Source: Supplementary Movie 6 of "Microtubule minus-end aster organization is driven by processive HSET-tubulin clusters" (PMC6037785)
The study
The authors use purified proteins, and also cultured human cells, to study how the human minus-end-directed motor HSET (KIFC1, a kinesin-14) organises microtubules, and whether tubulin that is not part of a microtubule affects this.

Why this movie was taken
It is a cell-free test with preformed microtubules stabilised by GMPCPP (1 µM tubulin in polymer, 10% Alexa594-labelled, magenta) mixed with 100 nM full-length EGFP-HSET (green), with ATP, GTP and taxol. Three separate reactions are shown side by side, differing in the soluble tubulin added: none (left), 2 µM (middle), 20 µM (right). The added tubulin is unlabelled, so it is not itself visible. HSET was added last, and each chamber was sealed and put on the microscope within about 1 min. Wide-field fluorescence with a 20× lens at 37 °C, one frame every 15 s, for 30 min; the clock shows min:sec. Scale bar labelled 100 µm.

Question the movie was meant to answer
How are the microtubules and HSET arranged over time, and does this depend on how much soluble tubulin is added?

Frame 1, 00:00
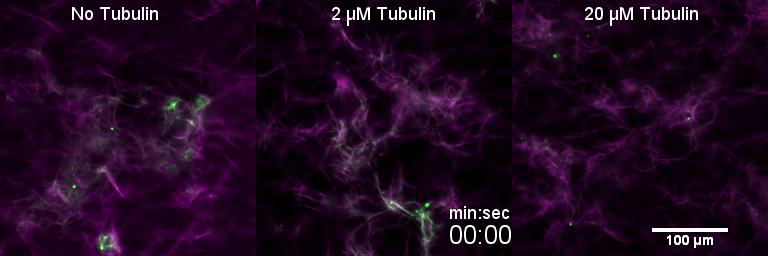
HSET crosslinks microtubules through a C-terminal motor domain, which walks toward minus ends using ATP, and an N-terminal tail, which binds a second microtubule without ATP. In other work, kinesin-14s use this pairing to bundle and slide microtubules, and HSET can build either contractile networks or asters (PMC6198040). GMPCPP and taxol keep these filaments from disassembling, so rearrangement should mainly reflect motor-driven movement. The experiment asks whether soluble tubulin alters that work, perhaps by binding the tail and linking or occupying motors. Because GTP and taxol are present, added tubulin could also assemble into unlabelled microtubules, a caveat especially at 20 µM.

About a minute after HSET was added, the microtubules already form loose, irregular networks of thin bundles in all three reactions, with no clear asters. HSET is unevenly distributed: without added tubulin it coats a hazy patch of network and concentrates in several knots, and one bent bundle carries more HSET at one end than along its shaft. At 2 µM it decorates bundles and enriches one tangle. At 20 µM HSET faintly follows the microtubule tangles, alongside a few bright puncta that are probably motor aggregates or clusters. A single frame cannot separate tubulin's effect from field-to-field variation, display settings or slight differences in start time.

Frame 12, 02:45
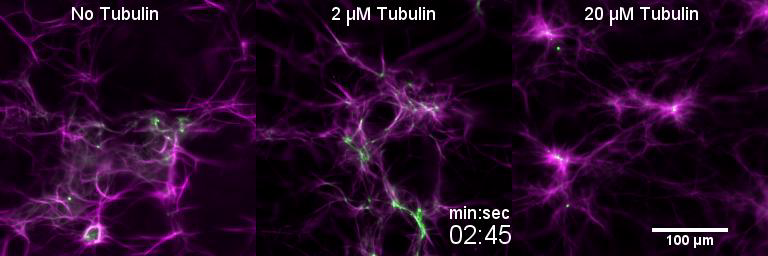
HSET is already reorganising the microtubules differently in the three reactions. At 20 µM tubulin, loose tangles contract from about 1 min onward into three main asters, with dense centres and radiating arms. HSET gathers in all three centres, and more sharply than the microtubules do: by 02:45 it is roughly ten times stronger there than in the surrounding arms, against less than fourfold for microtubules. That is expected if motors walk to minus ends and hold them together, though polarity is not marked. One bright punctum lies within a forming aster, but others stay outside, so these aggregates are probably not what drives focusing. Tubulin bound to the tail may cluster HSET into longer-travelling motors; unlabelled new polymer remains an alternative.

Without added tubulin, microtubules instead join into long, thick, connected bundles, although some of the sudden sharpening near 01:45 is refocusing. One bundle bows progressively into an arc, probably buckled by sliding or pulling forces, while HSET stays in the hazy patch and knots. At 2 µM, the network tightens into bundles around open spaces, with HSET in elongated tangles and only weak local focusing.

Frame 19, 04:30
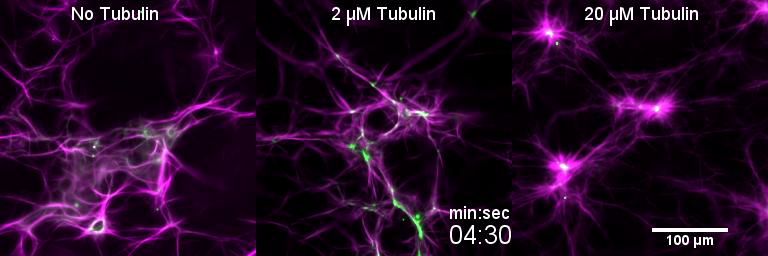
At 20 µM tubulin, HSET is now compacting and merging the asters. The paired foci steadily close by roughly 30 µm along the bundle joining them, mostly because the brighter focus travels toward its weaker neighbour, and the lower aster draws its neighbouring tangle inward. Overlapping arms let motors pull one centre toward another, probably by walking toward minus ends while their tails hold a second filament. HSET goes on accumulating in the centres, supporting minus-end focusing. Puncta beside two asters drift slightly inward, probably as passengers of the contracting network.

Without added tubulin, the same motor still generates force, but the network coarsens instead of focusing. Bundles thicken and straighten around the hazy patch, the bowed bundle opens into a branched junction, and an HSET-rich loop tightens. Some HSET knots fade, perhaps by spreading or leaving focus.

At 2 µM, the network remains intermediate: HSET-lined bundles straighten under probable tension and small tufts tighten, but they stay connected. This strengthens the dependence on tubulin without excluding new unlabelled polymer.

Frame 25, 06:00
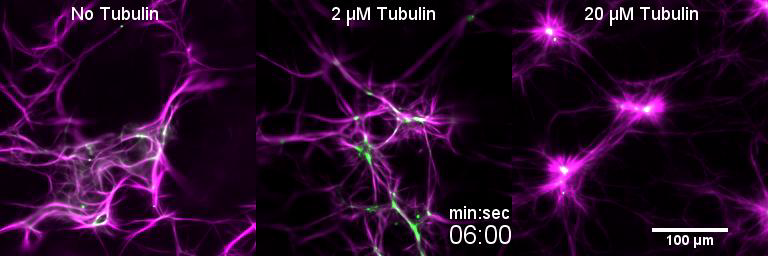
HSET is now contracting the tubulin-free network, not just coarsening it, so soluble tubulin seems to affect where that force focuses more than whether it is produced. The branched bundle beside the HSET patch steadily swings and retracts by tens of micrometres, its branches zipping into one thick cable. This probably reflects sliding and crosslinking along the cable's length, perhaps after an attachment gave way. Meanwhile HSET haze resolves into bright, discrete bundles, and a small ring collapses into an HSET-rich strand, so motors and filaments concentrate together without forming radial centres.

At 20 µM, the paired foci close by roughly another 20 µm but remain distinct, about 30 µm apart and joined by an HSET-rich bridge, while the bundle linking them to the lower aster consolidates. The other main asters barely move, suggesting that close, overlapping arms favour merger.

At 2 µM, bundles converge on an HSET-rich cluster that now looks weakly aster-like, while its link to the tangle below thins, perhaps as local contraction pulls them apart.

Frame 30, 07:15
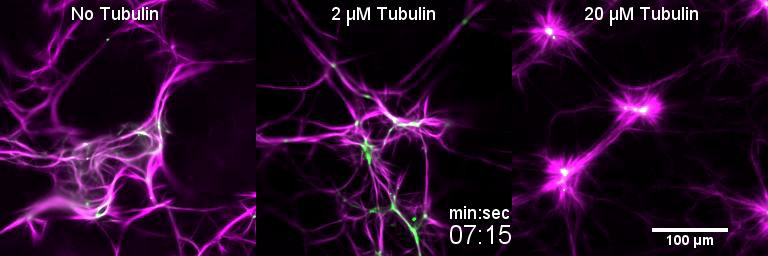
HSET keeps pulling the tubulin-free network inward as a connected, contractile gel. The free end of the branched cable and an HSET-lined loop beside it each shift roughly 10 µm toward the HSET-rich patch. Farther off, an HSET punctum at the tip of a thin bundle travels about 25 µm toward the network. The junction at the bundle's base moves the same way, so only some 10 µm of this is shortening of the bundle itself, with the punctum as a passenger. At about 0.3 µm/s the movement is far faster than HSET slides one microtubule over another in a purified assay, about 0.5 µm/min (PMC13265731), so it probably sums sliding at many overlaps. The loop remains open, so contraction still produces cables and rings rather than radial foci.

At 20 µM, the paired foci edge closer but are not yet one centre, while the lower aster and its linking bundle barely move. Most focusing there was therefore early, and the spacing may now be held by sparse overlap or balanced pulling.

At 2 µM, long bundles straighten and thicken around HSET-rich strands, suggesting tension between several attachment points, without a dominant aster.

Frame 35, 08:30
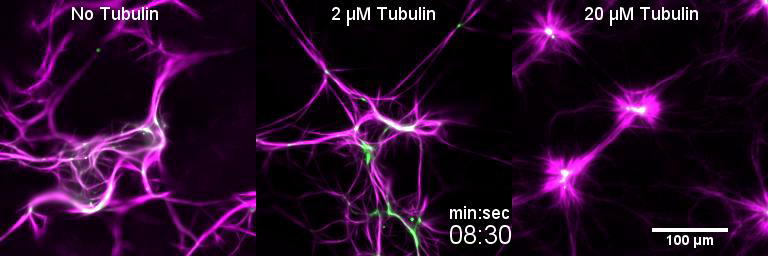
HSET is now zipping neighbouring bundles into single cables, most clearly without added tubulin. There, the HSET-lined loop that stayed open in the last note closes progressively into one thick, HSET-coated cable, nearly shut by 08:15. Motors bridging its two sides probably pull them together from the junctions, increasing overlap and recruiting more crosslinkers. Inside the patch, fine mesh coalesces into fewer strands with wider gaps. The distant HSET punctum keeps moving inward by about 19 µm at a steady 0.2–0.3 µm/s. The base of its bundle travels with it, so more than half of this is transport by the contracting network and the rest is shortening of the bundle, without any abrupt release.

At 2 µM, an HSET-rich bundle thickens into a smooth arc, and the bundles meeting it tighten. An outer punctum moves inward along its bundle by about 10 µm, while another junction shifts partly sideways, so tension is shared across the network instead of drawing everything to one pole.

At 20 µM, the paired foci share an elongated HSET core, but the aster positions barely change. This fits a settled radial architecture, with slow merging only inside already overlapping centres.

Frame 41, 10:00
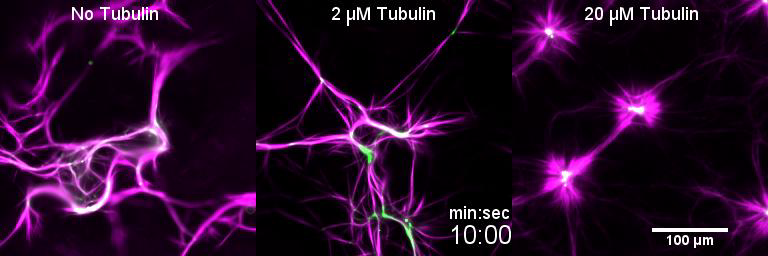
HSET is still tightening its two networks, while at 20 µM the paired foci finish merging between asters that otherwise stay put. Their two HSET peaks become one elongated core by about 09:15, which then shortens slightly.

At 2 µM, the upper branch point moves steadily about 13 µm toward the HSET-rich centre, and the outer punctum on a neighbouring bundle follows by about 12 µm. The central bundles merge into one smooth, HSET-coated hook, whose outer end splays into a microtubule fan. This looks like partial focusing: motors may gather minus ends into a linear core rather than a point, although polarity is unmarked.

Without added tubulin, the distant punctum keeps moving inward at about 0.2 µm/s, by now mostly carried with the base of its bundle, which shortens only slightly. The HSET-coated curved cable absorbs loose filaments at its edge, and strands above the mesh zip together. The mesh itself persists, perhaps held open by its attachments.

The bundle linking two of the 20 µM asters thins but does not shorten despite dense HSET cores. Pulling may be balanced, or crosslinks may now resist sliding.

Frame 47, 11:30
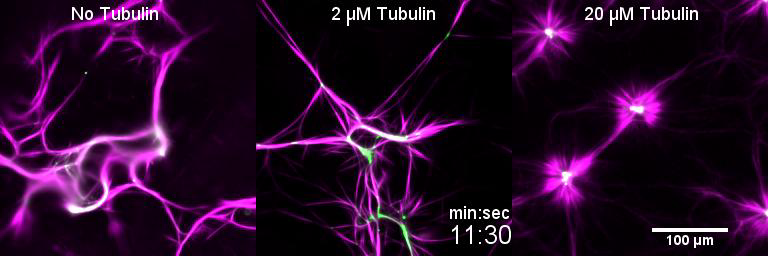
HSET keeps contracting the tubulin-free network, and the fine mesh that persisted in the last note is now simplifying as its strands gather into fewer cables. The HSET-rich curved cable thickens, and its blunt end shifts about 10 µm away from the shaft. This probably reflects motors pulling surrounding filaments into the densest crosslinked region. A focus shift at 10:15 blurs part of the patch, so its added haze is not evidence of HSET spreading. The distant punctum moves in by about 15 µm, slightly slower than before. Its thin bundle keeps its length while the junction at its base moves equally far, so the network is carrying the whole bundle rather than reeling it in.

At 2 µM, the upper branch point approaches the HSET-rich core by only about 5 µm, and the outer punctum by about 8 µm, so contraction is slowing. Rising tension or fewer free overlaps could explain this. The core remains a hook with a splayed end, while short radial tufts become clearer around it.

At 20 µM, the paired foci's shared core compacts slightly, but aster spacing holds: refinement is now local.

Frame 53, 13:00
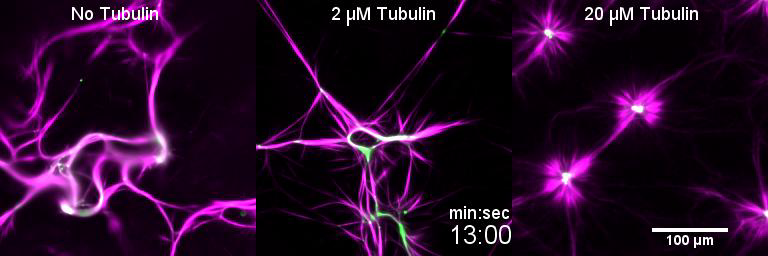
HSET is now condensing the remaining tubulin-free mesh into load-bearing struts. A hazy curtain of filaments gathers progressively into one strand joining a small HSET-rich knot to the curved cable. A side bundle meanwhile thins and straightens between the hub and its outer tuft, which suggests it is stretched by the contraction. In the curved cable, HSET stays intense at the blunt end, but the adjacent bend gradually dims and shows more HSET relative to microtubules. Filaments may be sliding out of the bend and leaving motor behind, although part of it may be out of focus. The distant punctum slows to about 0.1 µm/s. Its bundle still keeps its length, so this reflects slower movement of the network carrying it.

At 2 µM, the HSET-coated hook rounds into a nearly closed loop, and the upper branch point approaches by about 7–8 µm, so contraction there has not stalled. The outer punctum shifts mainly sideways, suggesting its bundle is swinging rather than shortening.

At 20 µM, the asters hardly move, consistent with a settled layout.

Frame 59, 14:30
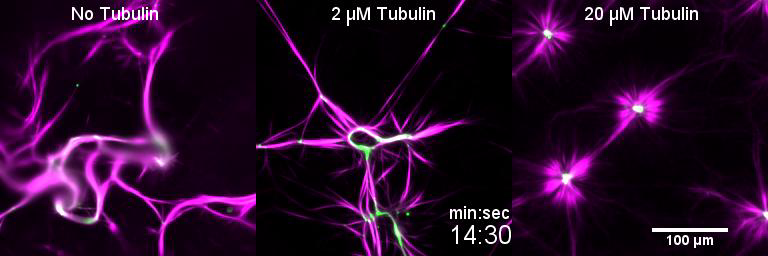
Without added tubulin, HSET is still drawing in the outlying cables, so the tubulin-free network has not settled. The side bundle's junction with the hub and the fork beyond it each move roughly 15–20 µm toward the curved cable, while that cable's bend shifts outward by about 10 µm. Motors are probably pulling both toward each other along the limb joining them. The distant punctum still creeps in at about 0.1 µm/s. The HSET-rich corner blurs while the outer tuft sharpens in place, so its haze is better explained by depth or focus than by motor leaving. Short filaments still bristle from the corner, perhaps a local hint of end-gathering that has not organised the surrounding network.

At 2 µM, the upper branch point comes in by another 9 µm or so. The outer punctum loses a side strand that had crossed it, a gap opening by about 13:45, and then moves roughly 7 µm away from the core. Losing that attachment may have let an outward pull win.

At 20 µM, the paired core looks slightly more compact and the asters keep their spacing.

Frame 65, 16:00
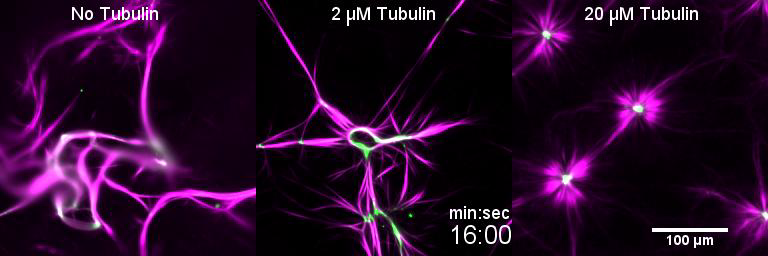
HSET is still hauling the tubulin-free network inward, and unequal pulling is now stretching the hub itself. The outer bundle, with its HSET punctum, travels about 15 µm inward. The side junction and the fork beyond it follow by roughly 10–15 µm. The hub's far shoulder shifts about 15 µm the same way, but the HSET-rich corner stays put, so the strut between them lengthens. Probably the dense mass beyond the shoulder pulls on crosslinks that slide rather than break. The lower bend sinks by about 8 µm and its span to the fixed blunt end dims, through thinning or tilt out of focus. The distant punctum swings sideways by about 10 µm and then stops approaching near 15:45.

At 2 µM, the upper branch point gains about 6 µm toward the open loop, while the outer punctum moves about 10 µm away along its bundle. Bundle mixed polarity or outside pulling could explain that.

At 20 µM, the asters hold their spacing, but labelled microtubules are starting to thin just outside the compact HSET cores. Filaments may be sliding outward, or HSET may be following ends extended by unlabelled tubulin.

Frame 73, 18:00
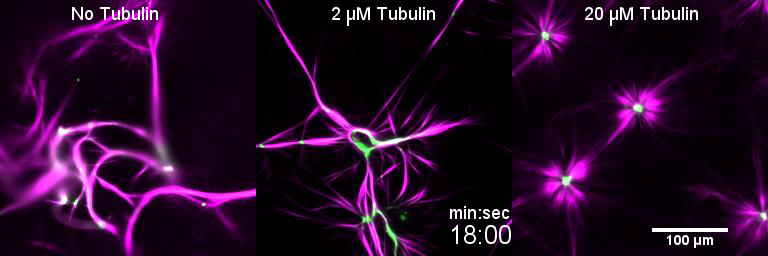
HSET is now straightening the tubulin-free network as well as drawing it in, so tension appears to be redistributed through a still-connected gel. The outer bundle and its HSET punctum travel roughly 18 µm inward, with the neighbouring fork and arched cable close behind. The blunt HSET-rich end meanwhile moves about 12 µm the opposite way, and the long cable above it loses its bow. This probably reflects slack being taken up between competing pulls. The internal struts separate into clearer arches, while a strand from a small HSET knot now meets the central cable, perhaps by zipping onto it as both come into focus. The lower HSET-rich knot rises roughly 15 µm into the hub. The distant punctum reverses, travelling about 15 µm back outward. The hub's near shoulder shifts by about the same amount, so the network is probably carrying it rather than pulling it in.

At 2 µM, the upper branch point gains another 7 µm or so while the HSET-lined loop narrows slightly. The outer punctum retreats by another 10 µm along its bundle, and the strand joining it to the core thins, so its filaments may be sliding apart.

At 20 µM, aster spacing remains unchanged, while labelled microtubules thin further around the HSET cores, leaving separate petal-like sheaves.

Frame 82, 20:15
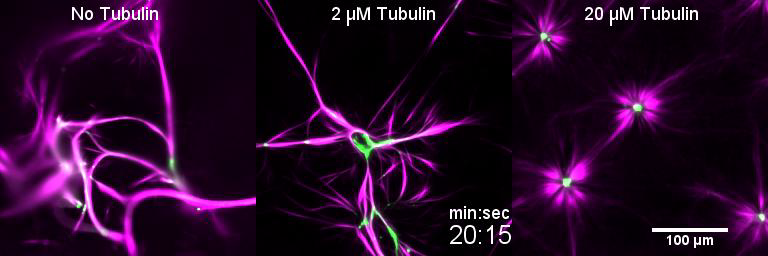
HSET is now drawing the tubulin-free network's inner and outer cables together. The blunt HSET-rich end moves steadily about 15 µm toward the thick outer cable, which shifts only 5–10 µm away, so the gap narrows. An HSET-coated link across it sharpens, and a motor-rich segment emerges at the foot of the long cable. Much of that sharpening is movement into focus, so the link probably existed earlier and the "blunt end" is better read as a junction. The junction dims and draws out, probably as tension slides its overlapping filaments, while the arches thin. The outer punctum moves about 10 µm inward along its cable. The distant punctum drifts farther outward and fades, probably leaving focus.

At 2 µM, the upper branch point barely moves. The outer punctum slips another 10 µm away from the core, while a second punctum, on the side bundle, edges about 7 µm toward it, so pulling differs between bundles. HSET becomes more prominent than microtubules around the still-open loop, perhaps as filaments slide out and leave motor behind.

At 20 µM, aster spacing persists, and labelled microtubules keep thinning around the cores, so compact HSET spots stand out within the sheaves.

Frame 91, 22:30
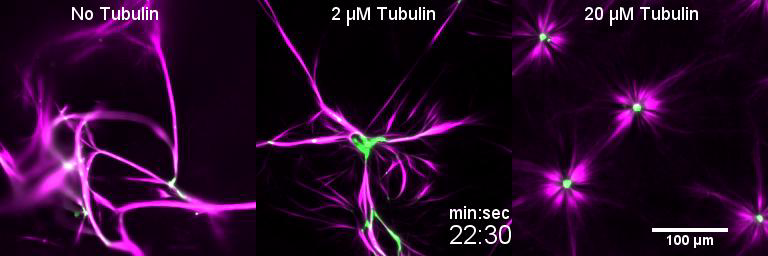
HSET now gathers several tubulin-free cables at one motor-rich junction. The HSET-rich foot of the long cable moves roughly 25 µm toward the thick outer cable and compacts into a node where an inner cable and a side branch meet. Coming into focus sharpens it, but its steady displacement is real. The inner cable loses its bow, the side branch swings round, and the outer cable flattens as its fork shifts about 20 µm away from the hub. The node probably transmits pull between cables, so they straighten under tension instead of forming an aster. The upper arch broadens and fades, more likely tilting out of focus than coming apart.

At 2 µM, the HSET-lined loop nearly fills in, leaving a small gap in a triangular motor-rich core. Its arm toward the microtubule fan withdraws by about 25 µm, and labelled microtubules thin along the vacated span, so the fan is losing overlap with the core. Two puncta on the side bundle move inward by about 5–10 µm, while the upper branch point barely moves.

At 20 µM, aster spacing persists, and microtubule signal beside the compact HSET spots has fallen to about half its 11:30 level, more than in the outer sheaves.

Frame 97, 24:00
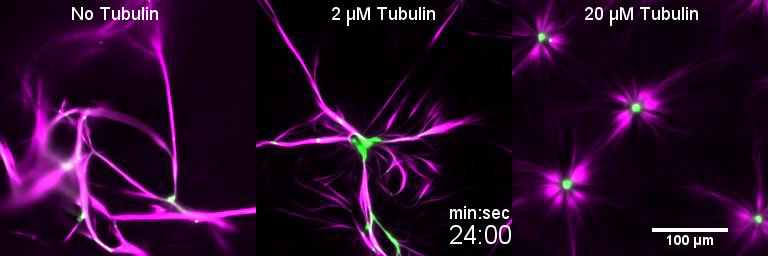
HSET keeps moving the motor-rich node toward the thick outer cable of the tubulin-free network, and the supporting cables are probably yielding to that pull. The node travels about 20 µm at a steady 0.2 µm/s, faster than the outer cable moves away (about 10 µm), so the HSET-coated link between them shortens and dims. The inner cable lengthens by roughly 20 µm and thins, about half of it at each end: its node end is pulled away while its junction at the hub slips some 9 µm toward the central cable. Its filaments probably slide past one another while crosslinkers keep it intact. The long cable also extends behind the node. The outer cable changes from arched to almost straight as its fork moves about 13 µm away from the node, which supports tension passing through the junction. The hub blurs further, probably by leaving focus.

At 2 µM, the triangular HSET core changes little, but its arm toward the fan shortens by several micrometres and the span beyond keeps thinning. The upper branch point comes in by only about 5 µm.

At 20 µM, the asters hold their spacing with compact HSET cores, so large-scale remodelling is strongest without added tubulin.

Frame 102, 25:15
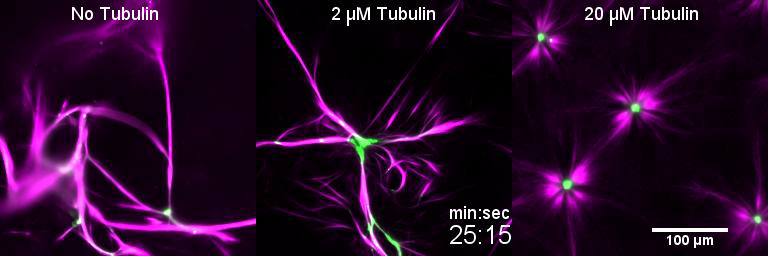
HSET's motor-rich node is now mostly being carried along with the outer cable rather than reeled toward it, so the tubulin-free network is probably being stretched by pulling from outside the view. The node still moves about 18 µm at roughly 0.2 µm/s, but the outer cable recedes nearly as fast (about 15 µm). The HSET-coated link between them therefore hardly shortens, and the cable bows slightly away from the node, not toward it. The long cable yields: the segment between the arch's attachment and the node extends by about 15 µm into a faint neck, probably by filaments sliding out of overlap while crosslinkers keep it continuous. The inner cable mainly swings, and its hub end slips about 10 µm along the central cable, with little of its earlier lengthening.

At 2 µM, the triangular HSET core shifts about 5 µm away from the fan, and HSET all but leaves the arm that reached toward it. The microtubules bridging that span are fading, so this attachment is probably yielding too. A bundle punctum edges inward by about 4 µm. At 20 µM, the asters remain in place with compact HSET cores.

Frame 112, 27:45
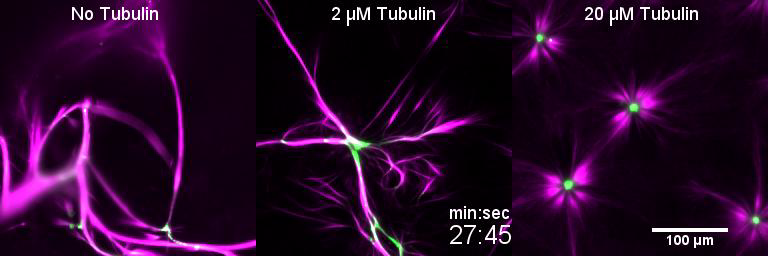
HSET's crosslinks now appear to give way at one attachment in the tubulin-free network. The upper arch's contact with the long cable thins, and by about 27:00 a gap separates them. The arch's end barely recoils, so its overlap was probably slipping apart gradually rather than snapping under high tension, although part of the arch is out of focus and a faint link could remain. No longer tethered, the long cable bows about 15 µm away from the arch.

The motor-rich node still travels roughly 20 µm with the outer cable, but slows from about 0.2 to 0.1 µm/s. Its faint neck lengthens by about the same amount without breaking, so sliding there probably absorbs nearly all the pull.

At 2 µM, the triangular HSET core narrows and shifts about 9 µm toward the incoming bundles and away from the fan, which is now joined to it only by a thin microtubule strand. Microtubules increasingly overlap the core's upper edge. Side-bundle puncta move inward by about 5 µm, consistent with slow local compaction.

At 20 µM, the asters essentially hold their spacing and HSET cores.

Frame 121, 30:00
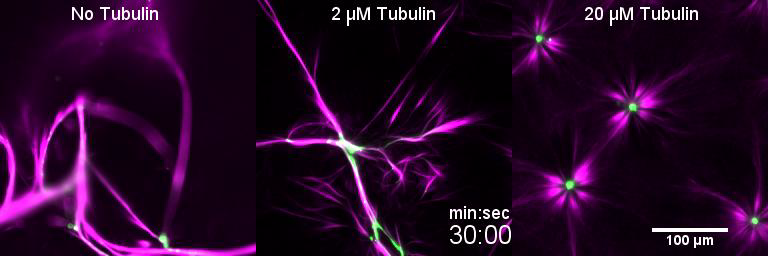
HSET has shortened the link between the motor-rich node and the outer cable in the tubulin-free network. The node moves about 15 µm, still near 0.1 µm/s, while the cable recedes only about 5 µm, so their approach resumes instead of the node merely being carried along. The hub yields too: its loop elongates as the lower corner drops by roughly 15–20 µm and the apex barely moves. Unequal pulling probably slides crosslinked filaments there. A focus shift near 29:00 blurs the neck, so whether it holds is unclear.

At 2 µM, the HSET core shifts about 8 µm toward the incoming bundles and overlaps microtubules more, while its strand to the fan fades further and the fan stays behind. The core is therefore compacting with some bundles while losing its hold on another.

At 20 µM, aster spacing and HSET centres persist, each now a bright spot ringed by microtubule-poor space. Within 30 minutes, soluble tubulin goes with early, stable asters, and its absence with a still-straining bundle network. The movie cannot distinguish tubulin-driven HSET clustering from unlabelled polymer, nor confirm filament polarity.

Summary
HSET turns ATP into filament movement by walking toward minus ends while its tail holds a second microtubule. Different outcomes followed from the same motor. All three reactions began as loose networks (00:00). With 20 µM tubulin, tangles contracted from about 1 min into asters, and by 02:45 HSET was already far more concentrated in their centres than the microtubules were. Two close foci merged by about 09:15, while the other spacing was essentially fixed from 07:15. The centres kept changing: broad, microtubule-overlapping HSET cores became compact, motor-dominated spots by 22:30. Without added tubulin, filaments zipped into long cables and HSET worked as the crosslinker of a contractile gel. Loops closed by about 08:30, and outlying cables moved inward at roughly 0.1–0.3 µm/s. One distant bundle was largely carried by the network, reversing near 15:45. From about 20:00 a motor-rich node passed tension between cables, one attachment apparently slipped apart near 27:00, and the network was still straining at 30:00. With 2 µM, straight bundles converged on a hook-shaped HSET core that slowly compacted, while one outer bundle slid away from about 13:45 and the link to its microtubule fan thinned after about 21:00.

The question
Arrangement clearly differs with added tubulin: connected cables without it, bundles meeting at an irregular HSET-rich hub at 2 µM, and separate radial asters with central HSET at 20 µM. The frames at 07:15 and 14:30 show this best, and 22:30 and 30:00 show that it persists. The movie answers the question clearly for these fields, but only partly as a general dose dependence: there is one field per condition, the starting HSET distribution varied, and the full-length HSET panel of Supplementary Movie 2 is the same tubulin-free field, not a repeat. In that movie, HSET lacking its motor or its tail builds no network, so both parts are needed for contraction. The present movie does not show why tubulin matters. Tubulin bridging HSET tails into clusters fits: other work links such clustering to longer HSET runs (PMC13265731), and in Supplementary Movie 8 HSET clustered on quantum dots gathers stabilised microtubules into small, motor-centred asters, with no added tubulin listed. Unlabelled polymer formed with GTP and taxol could still contribute, and minus ends were not marked.

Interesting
First, labelled microtubules thin out around the 20 µM aster cores, leaving HSET spots within petal-like sheaves (14:30 versus 22:30 and 30:00). Signal beside the cores falls by 60–70% after 11:30, against 20–30% in the sheaves, so bleaching alone is unlikely. HSET may follow minus ends extended by unlabelled tubulin, or filaments may slide outward. The change is clear but its cause is uncertain. Label the soluble tubulin in a second colour, or replace GTP with GDP.

Second, the bundle joining two of these asters loses about 70% of its signal after 07:15 while their spacing stays within 129–136 µm. Its filaments may be sorted into either pole, removing the overlap needed for merger. I am moderately confident. Track sparse, polarity-marked microtubules in the link.

Third, links stretch for minutes before yielding, both between tubulin-free cables (24:00–27:45) and between the 2 µM core and its fan (22:30–30:00), suggesting that HSET crosslinks slip under load. Confidence is moderate at 2 µM and lower without tubulin because of focus changes. Image in three dimensions, and pull bundles with optical tweezers with and without ATP.

